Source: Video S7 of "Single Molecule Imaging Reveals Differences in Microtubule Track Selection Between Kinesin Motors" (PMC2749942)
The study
The authors image kinesin motors and vesicle cargoes in live cultured cells, and compare where they travel with the microtubule populations present in the same cells.

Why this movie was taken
It belongs to the part on vesicles carrying the voltage-gated potassium channel Kv1.5. An HL-1 atrial myocyte (mouse line) expressing Kv1.5-GFP (green) was filmed live by wide-field microscopy with a 100× objective. By the methods, Kv1.5-GFP cells were held at 19°C for 3 h to collect secretory proteins in the trans-Golgi, then shifted to 37°C to start transport out of it. After filming, the cell was fixed and stained for total β-tubulin (red; label "Fix MT-Rho"). The red layer is therefore one still image of all microtubules laid under every green frame, not a live signal, and cells can shrink or shift on fixation. Single panel; 30 frames, 5 s apart, printed clock 0.0 to 145.0 s. Scale bar 5 µm. No inhibitory construct is mentioned for this cell.

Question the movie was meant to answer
Do Kv1.5-GFP vesicles move during the recording, and how do their positions and any paths relate to the microtubules?

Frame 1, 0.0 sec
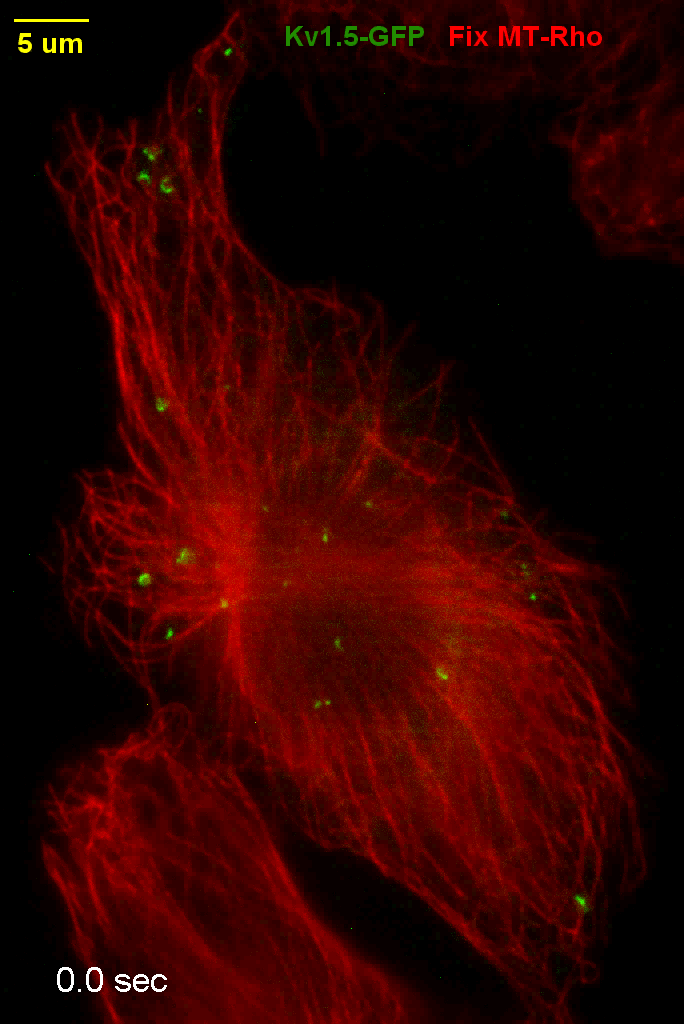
This HL-1 atrial myocyte is handling Kv1.5, the channel that carries the ultra-rapid delayed rectifier K⁺ current and helps repolarize atrial cells. Kv1.5 is made in the ER, sorted through the Golgi and carried to the plasma membrane in vesicles; in other cells, kinesins typically haul such carriers outward along microtubules, while dynein carries endocytosed cargo inward. The 19°C hold should have gathered new channel in the trans-Golgi, and warming should release it. The experiment asks whether Kv1.5 carriers then move, and along which microtubules.

At time zero, Kv1.5-GFP sits in roughly twenty discrete puncta over a faint haze, without one dominant Golgi-like mass, so much of the visible channel is already dispersed. Some puncta lie centrally, and others have reached the cell margins and the tip of the long protrusion. Several there are about 1 µm across and ring- or crescent-shaped, too large for single small transport vesicles; they are probably endosomes, larger carriers or clusters. The microtubules fan from a dense zone, probably the organizing centre, into the protrusion and periphery, giving carriers long potential tracks. Many puncta overlie or adjoin them, but where the array is this dense, overlap could be chance, and the tubulin was fixed afterwards. One frame cannot show motion.

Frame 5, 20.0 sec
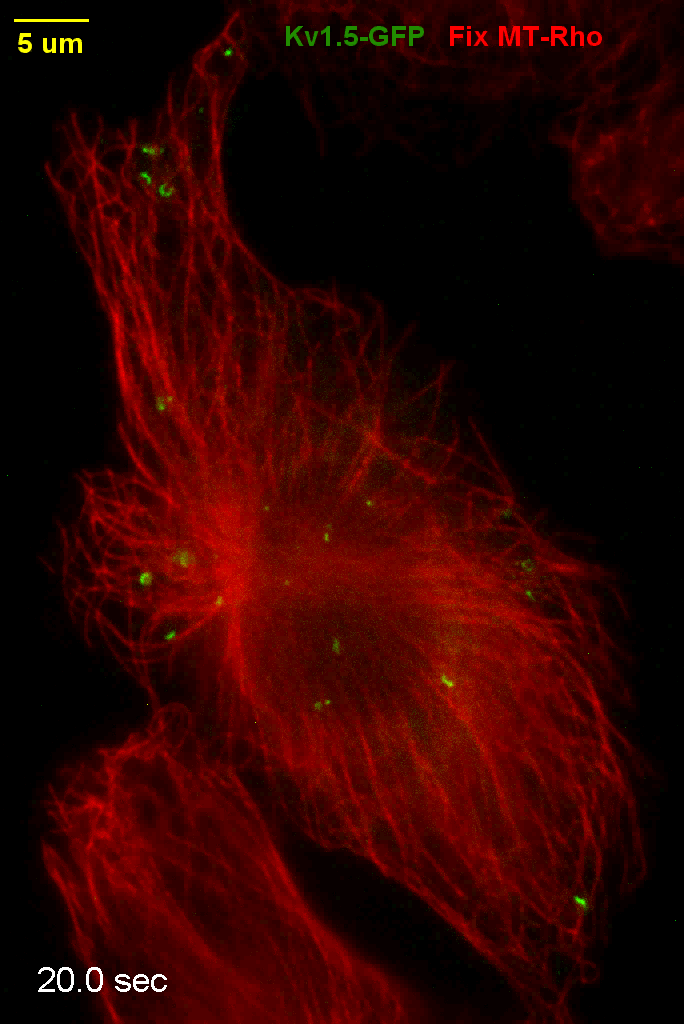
Over these 20 seconds the Kv1.5 carriers mostly stay parked. Nearly every punctum can be followed, displaced by only a few tenths of a micron, and no carrier makes a run along the protrusion. Kinesins in other cells typically move near 0.5-1 µm/s, so an engaged carrier could have covered 10 µm or more. The carriers are probably tethered, crowded, or held by motors pausing or pulling against each other, though small, fast vesicles could be missed at 5-second sampling.

The clearest shift is a bright carrier on the far side of the cell from the dense microtubule zone. It steps about half a micron outward, mainly between 5 and 10 seconds, then stops, roughly parallel to nearby microtubules. A short motor pull fits, but so does passive drift. An elongated carrier near the opposite margin rotates toward the line of an adjacent microtubule bundle, and the protrusion's curved structures change shape, so these compartments are flexible, whether by membrane remodelling or turning in place.

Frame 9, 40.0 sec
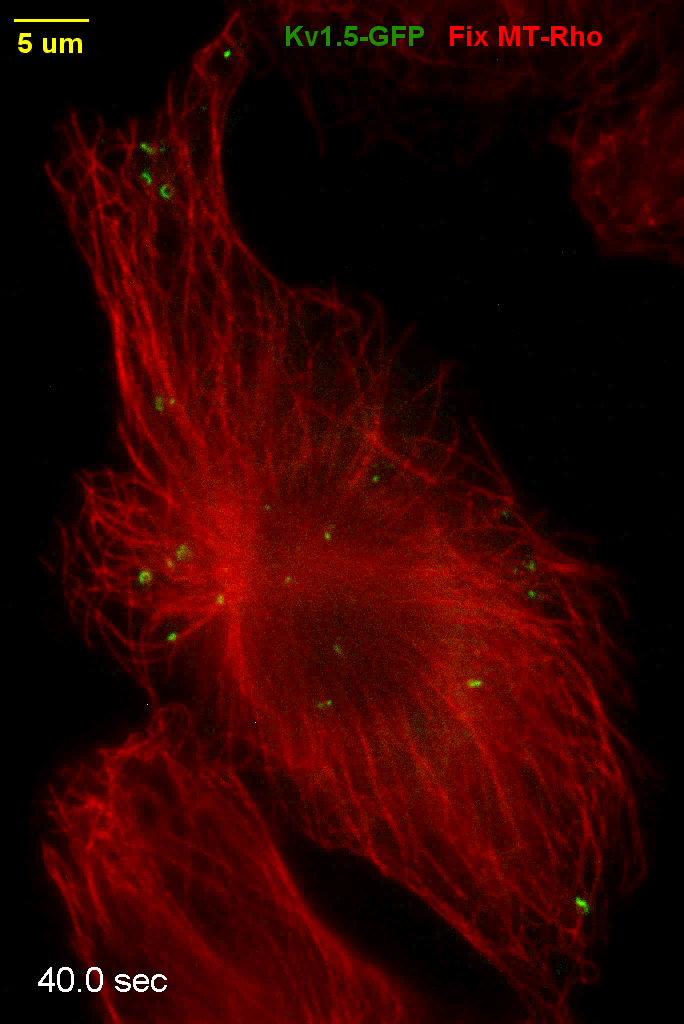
Kv1.5 carriers are now making short directed moves amid a mostly parked population. The bright elongated carrier opposite the dense microtubule zone, apparently the one that stepped earlier, creeps, then accelerates: of nearly 2 µm outward travel, about 1 µm comes in the last 5 seconds. As it moves, its long axis swings from roughly along the adjacent diagonal bundle into its direction of travel. That fits a motor engaging and pulling it onto another track, so its earlier stop was a pause. A smaller carrier jumps about 1 µm toward the nearer margin between 30 and 35 seconds, then slows again.

Both runs average about 0.2 µm/s between frames, below typical kinesin speeds, so hidden pauses or drag are likely. Outward travel suggests kinesin if plus ends lie peripherally, but the later-fixed tubulin cannot identify the track.

A small punctum also appears beside the diffuse carrier near the dense zone by 25 seconds and persists; budding, arrival or entry into focus could explain it.

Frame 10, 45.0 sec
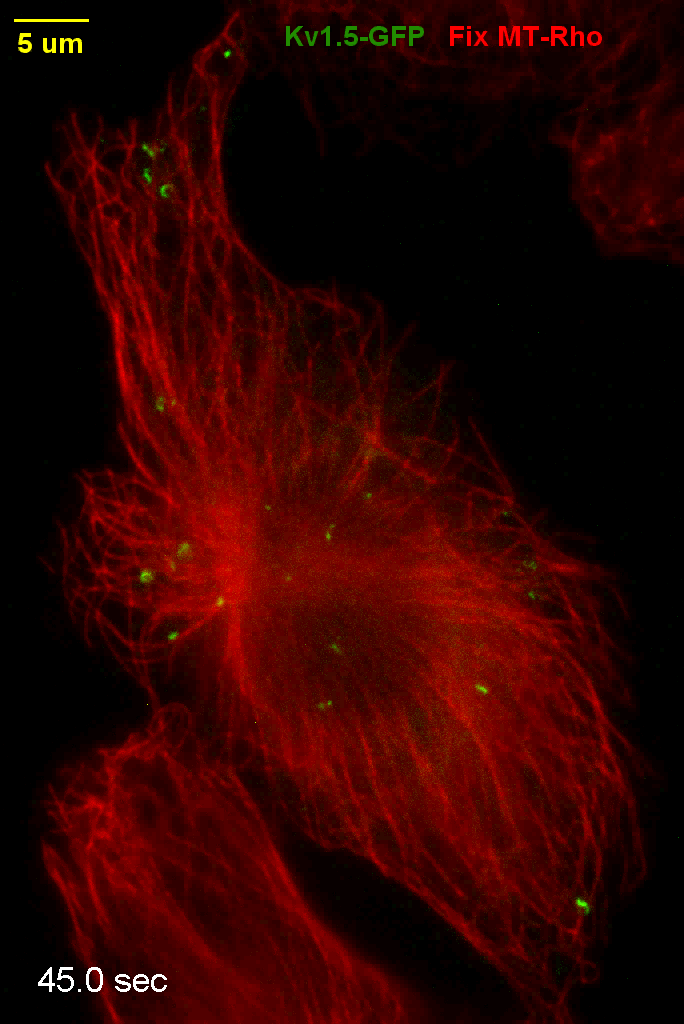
Kv1.5 traffic now runs both ways. The small carrier that jumped toward the nearer margin at 30-35 seconds has reversed. It travels about 1.2 µm back into the cell, averaging 0.25 µm/s, to within about 0.3 µm of its position before the jump, and no other carrier nearby could be confused with it. Both legs run roughly parallel to the microtubules that converge on a bright focus beside it. Such reversals happen when cargo carries both kinesin and dynein; purified kinesin and dynein on one vesicle are enough to produce them in vitro (PMC10662051). Dynein would be the likely motor for the inward run if plus ends point outward, but recoil on a tether would also return the carrier to its start.

The bright elongated carrier continues outward, slowing to about 0.13 µm/s over roughly 0.6 µm. Its long axis swings back toward the diagonal bundle and its path bends the same way, so it is probably changing tracks or following a curved one.

Most other carriers, including those in the protrusion and at the far tip, remain parked, so movement depends on each carrier's local engagement rather than on flow of the whole cytoplasm.

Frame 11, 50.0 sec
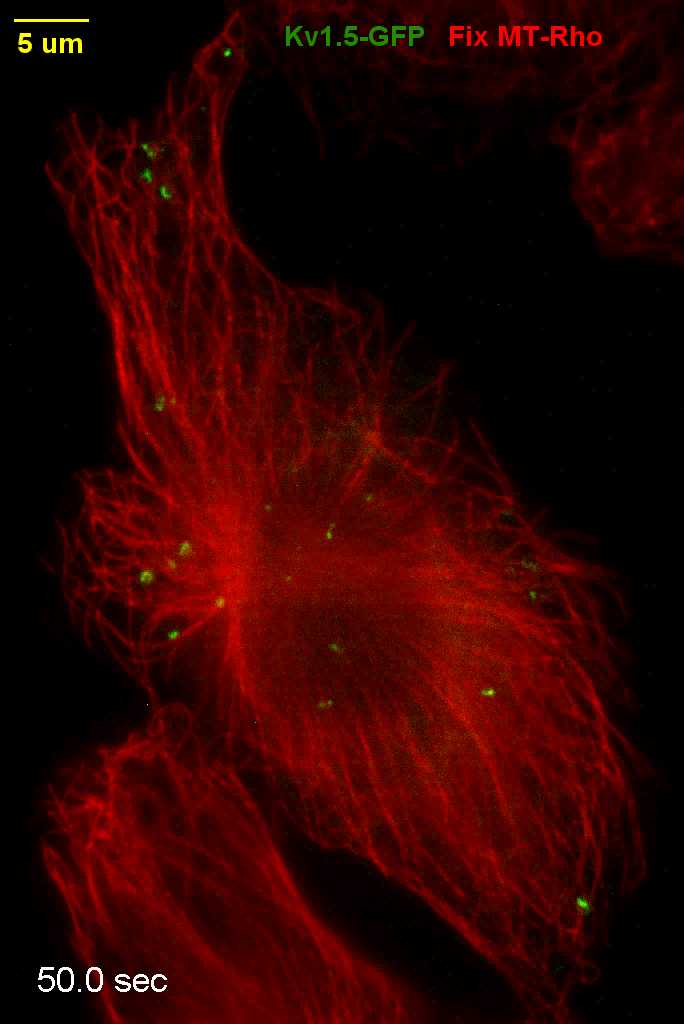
Kv1.5 transport has almost paused, with one carrier still advancing. The bright elongated carrier opposite the dense microtubule zone moves another half micron outward, about 0.1 µm/s, so it has slowed since its 35-40 second run. It travels roughly along its previous long axis, then pivots to lie more across the steep microtubule bundles, with its brighter end now leading. This weakens the earlier idea that it was settling onto the diagonal bundle. A carrier held at one end by a few motors, or contacting two crossing microtubules, could swing and slow this way, but loose tethering with drift would look similar.

The other recognizable carriers shift by no more than about 0.2 µm, so the inward run has not continued, which suggests a brief motor bout rather than sustained retrieval. The paired central puncta keep their spacing, and the large carrier at the far margin stays parked, so nearby carriers are not being swept along by cytoplasmic flow.

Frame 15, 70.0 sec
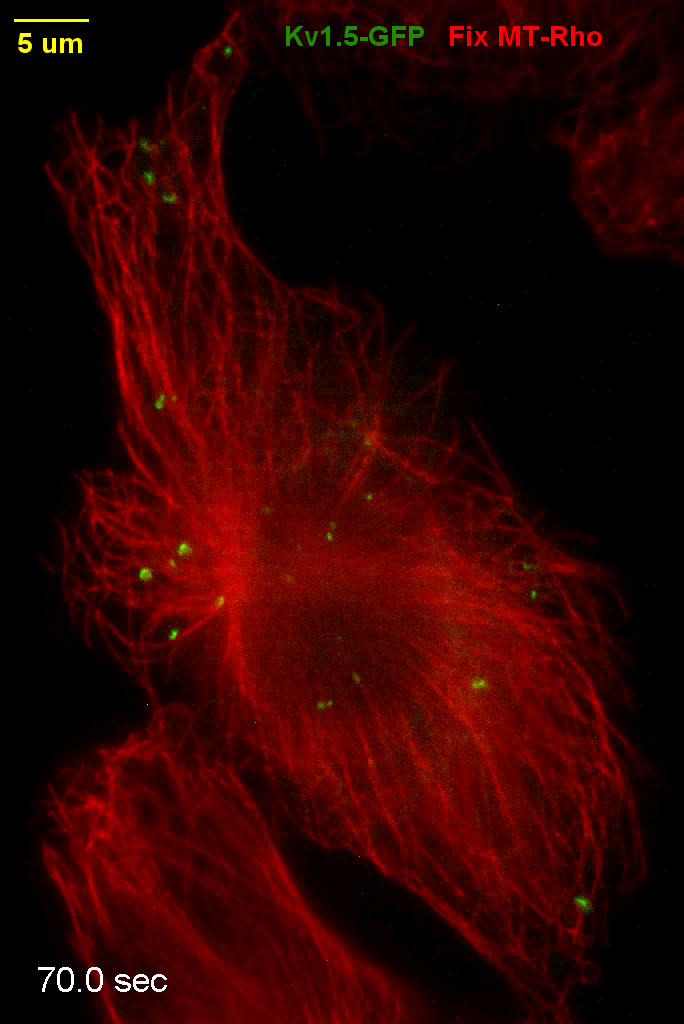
Kv1.5 transport resumes with a new carrier joining in. The diffuse central carrier, in the microtubule-sparse area that is probably above or below the nucleus, travels about 2.5 µm away from the dense microtubule zone. It barely moves until 55 seconds and then speeds up: about 0.4 µm by 60 seconds while stretched along a shallow diagonal, nearly 0.9 µm as it tightens into a compact spot by 65 seconds, and 1.2 µm in the last 5 seconds, near 0.24 µm/s. Stretching before acceleration fits a motor pulling on a tethered or flexible membrane until it comes free, although the stretch lies well off the later path and a change in focus could also sharpen it. Its final path roughly parallels the radial microtubules ahead, and outward kinesin transport is likely if plus ends lie peripherally.

The bright elongated carrier has reversed, creeping almost 1 µm back inward at under 0.1 µm/s while its axis tilts and returns. Opposing motors or a recoiling tether could do this, so its outward trip was not committed delivery. Most peripheral carriers remain parked.

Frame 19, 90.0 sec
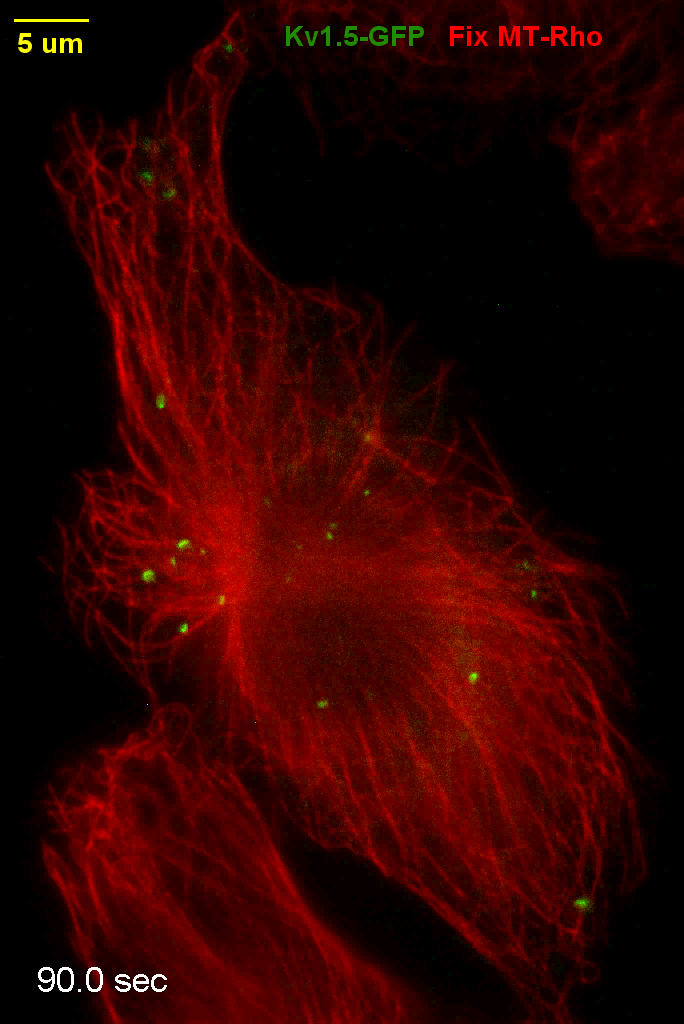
Kv1.5 traffic shifts to the dense microtubule zone, where carriers now move both ways. A small carrier first appears at that zone's edge at 85 seconds and sits about 1.2 µm farther outward at 90 seconds (near 0.25 µm/s). Kinesin would be the likely motor if plus ends lie peripherally, although the carrier could simply have entered focus. Nearby, a bright carrier parked until 80 seconds creeps inward nearly 1 µm, in line with a prominent microtubule bundle converging on that zone. This is a close match between path and bundle, and suggests dynein or another minus-end-directed pull.

Two Kv1.5 carriers at the edge of the microtubule-sparse area, held roughly 0.6 µm apart since the start, become one elongated spot at 75 seconds and stay so. Their summed signal holds and the other central pair remains resolved, so loss of focus is unlikely; tight docking, overlap or fusion would fit.

The lone central carrier's run continues for about 1 µm to 75 seconds, then slows and fades, probably leaving focus. The bright elongated carrier opposite shifts inward another half micron, then stops and looks compact, perhaps by turning end-on. Protrusion carriers stay parked, some dimming.

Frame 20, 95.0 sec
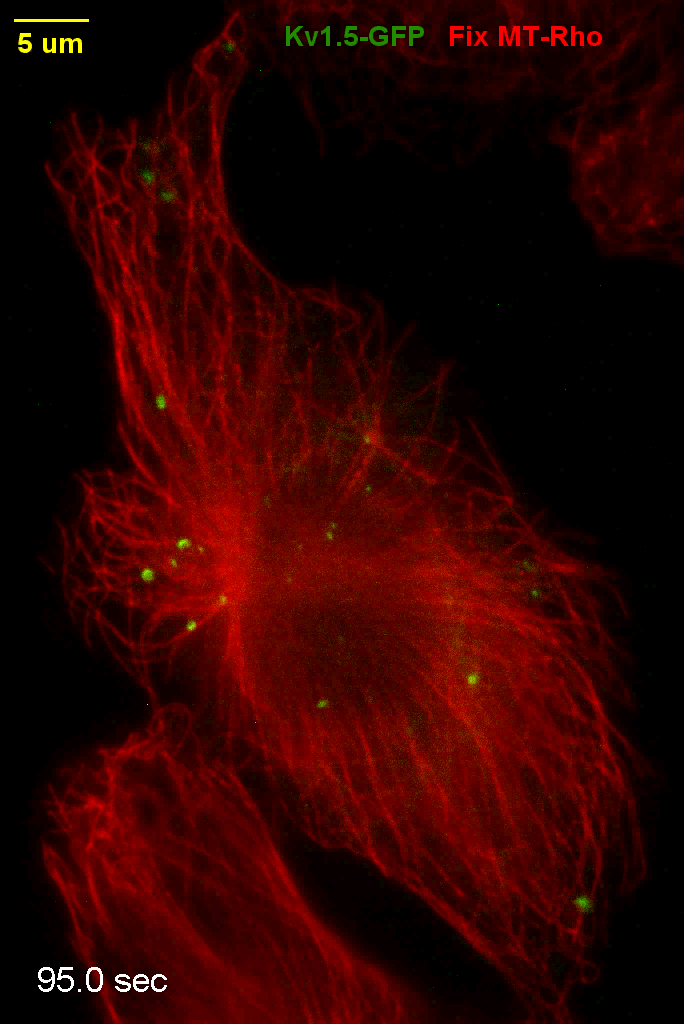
Kv1.5 transport narrows to one clear mover. The bright carrier near the dense microtubule zone, which began creeping inward after 80 seconds, advances about another half micron toward that zone, near 0.1 µm/s. It now lies directly over the prominent converging bundle, having been slightly beside it. Continued travel in the same direction, along this line, strengthens the case for microtubule-guided movement over random drift. Dynein is the likely motor if minus ends gather at the dense zone. The slow average could reflect brief pulls separated by pauses, drag on a large carrier or opposing kinesin, and the exact bundle overlap remains uncertain because tubulin was fixed later.

The small carrier that had just moved outward nearby has nearly stopped, shifting under 0.2 µm, so its run was brief. The carrier at the bundle's inner end also stays put, as do the paired central carriers, so the inward mover is not being swept along by local cytoplasmic flow.

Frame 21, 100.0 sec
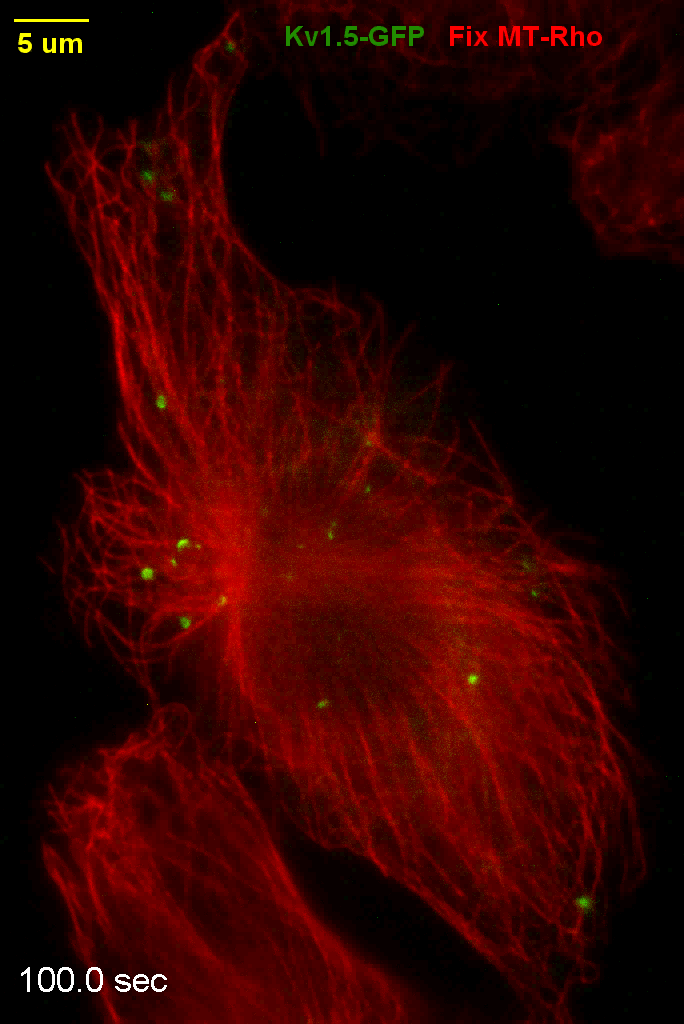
Kv1.5's inward carrier near the dense microtubule zone does not continue its run. It shifts about 0.4-0.5 µm, mostly sideways off the converging bundle and slightly back outward, and now sits in the gap beside it. This weakens the earlier case for sustained, bundle-guided travel. A carrier that loses its motor grip could recoil or drift like this, and one still held by a few motors or a tether could swing around its attachment. Capture by a neighbouring microtubule, or a pull from an opposing kinesin, would also fit. A single sideways step cannot separate these, nor can the later-fixed tubulin show whether the live microtubule itself moved.

The carrier at the bundle's inner end stays put, as do the small carriers nearby, the paired central ones and those in the protrusion, so this is a local event rather than cytoplasmic flow. The bright carrier on the opposite side also remains stopped, and most of the Kv1.5 pool is still parked.

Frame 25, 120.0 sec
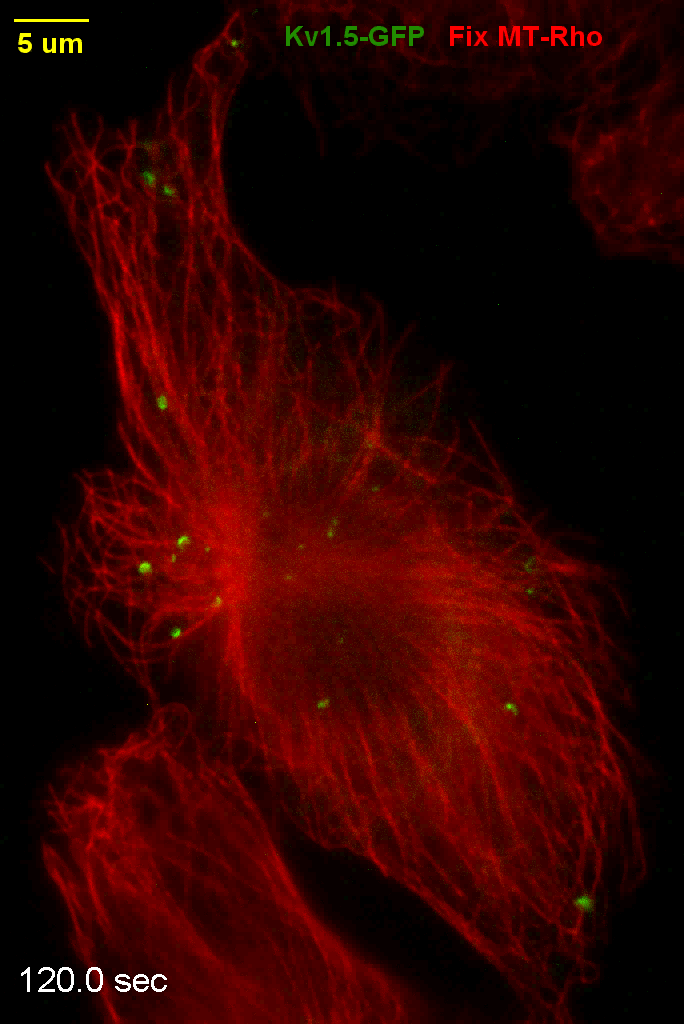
Kv1.5 transport picks up again, with two carriers heading outward while most of the pool stays parked. The bright carrier opposite the dense microtubule zone, compact and stopped at 100 seconds, covers about 3 µm toward the margin. It runs about 1.3 µm in the first 5 seconds (0.27 µm/s), slows to 0.1 µm/s, then advances again, so its earlier inward creep was another reversal within a longer outward trip. It becomes elongated during the first run, but with its long axis some 50° off its path, and lies along its path only by 120 seconds. That does not show a motor simply stretching the membrane forward; a tubule turning while held at more than one point would fit better. Kinesin is likely if plus ends lie peripherally, but the path crosses neighbouring steep bundles obliquely, so its track is unclear.

The carrier that slipped off the converging bundle creeps outward about 1 µm, mostly between 105 and 115 seconds, and settles close beside that bundle, where it sat before its inward trip. Its inward trip, sideways slip and return suggest opposing motors on one cargo, and restore some support for bundle guidance, though recoil on a tether remains possible. The small carrier that went out and back at 30-45 seconds also shifts half a micron toward the margin in the last 5 seconds.

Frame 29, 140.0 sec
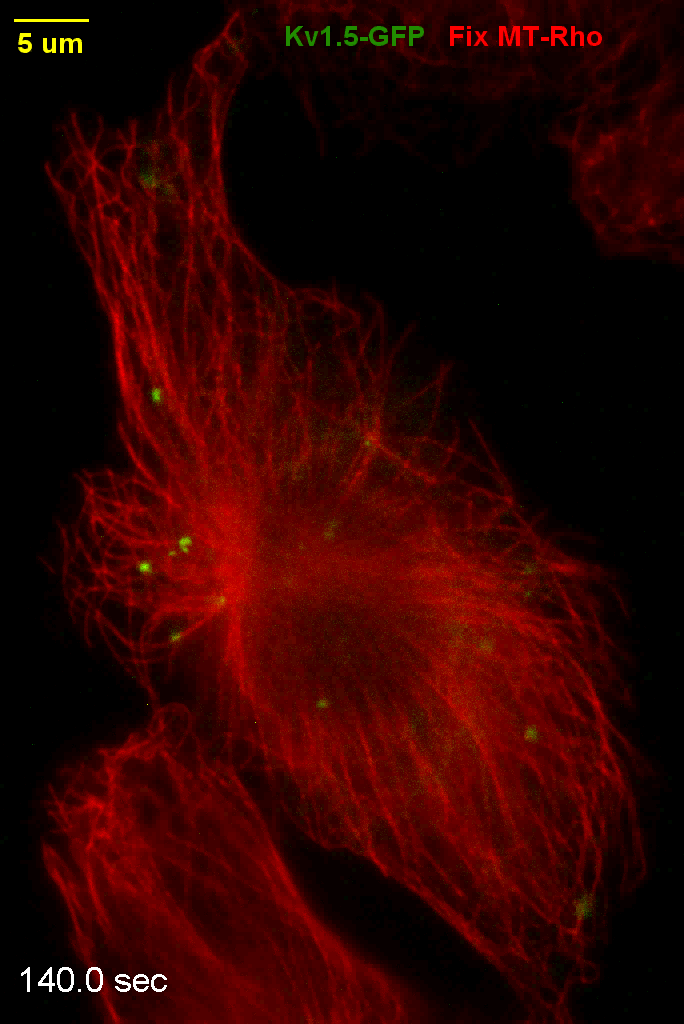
Kv1.5's main outward carrier makes another motor-like run and then stalls, while a smaller one also heads out. The bright carrier opposite the dense microtubule zone gains about 2.3 µm. It covers about 1.1 µm in the first 5 seconds (0.22 µm/s), then slows through about 0.1 µm/s to near rest by 140 seconds, still several microns short of the margin. Its first step roughly parallels the steep microtubules nearby, then its path bends more obliquely. This restores some support for track guidance there, with a track change or extra drag likely as it slows. Kinesin remains the likely motor, but no delivery to the membrane is seen.

The small carrier that went out and back at 30-45 seconds leaves again toward the same margin, gaining about 0.9 µm by 130 seconds at 0.1 µm/s, nearly parallel to the microtubules beside it, then fades. Repeated outward trips fit a motor that keeps re-engaging. A carrier at the base of the protrusion jerks about 0.7 µm outward, with one partial step back, too little to distinguish pulling from drift.

At 140 seconds, many carriers at the protrusion and far margin blur together while others appear elsewhere. This is probably a focus shift rather than fusion or new budding, and it suggests that carriers occupy several depths.

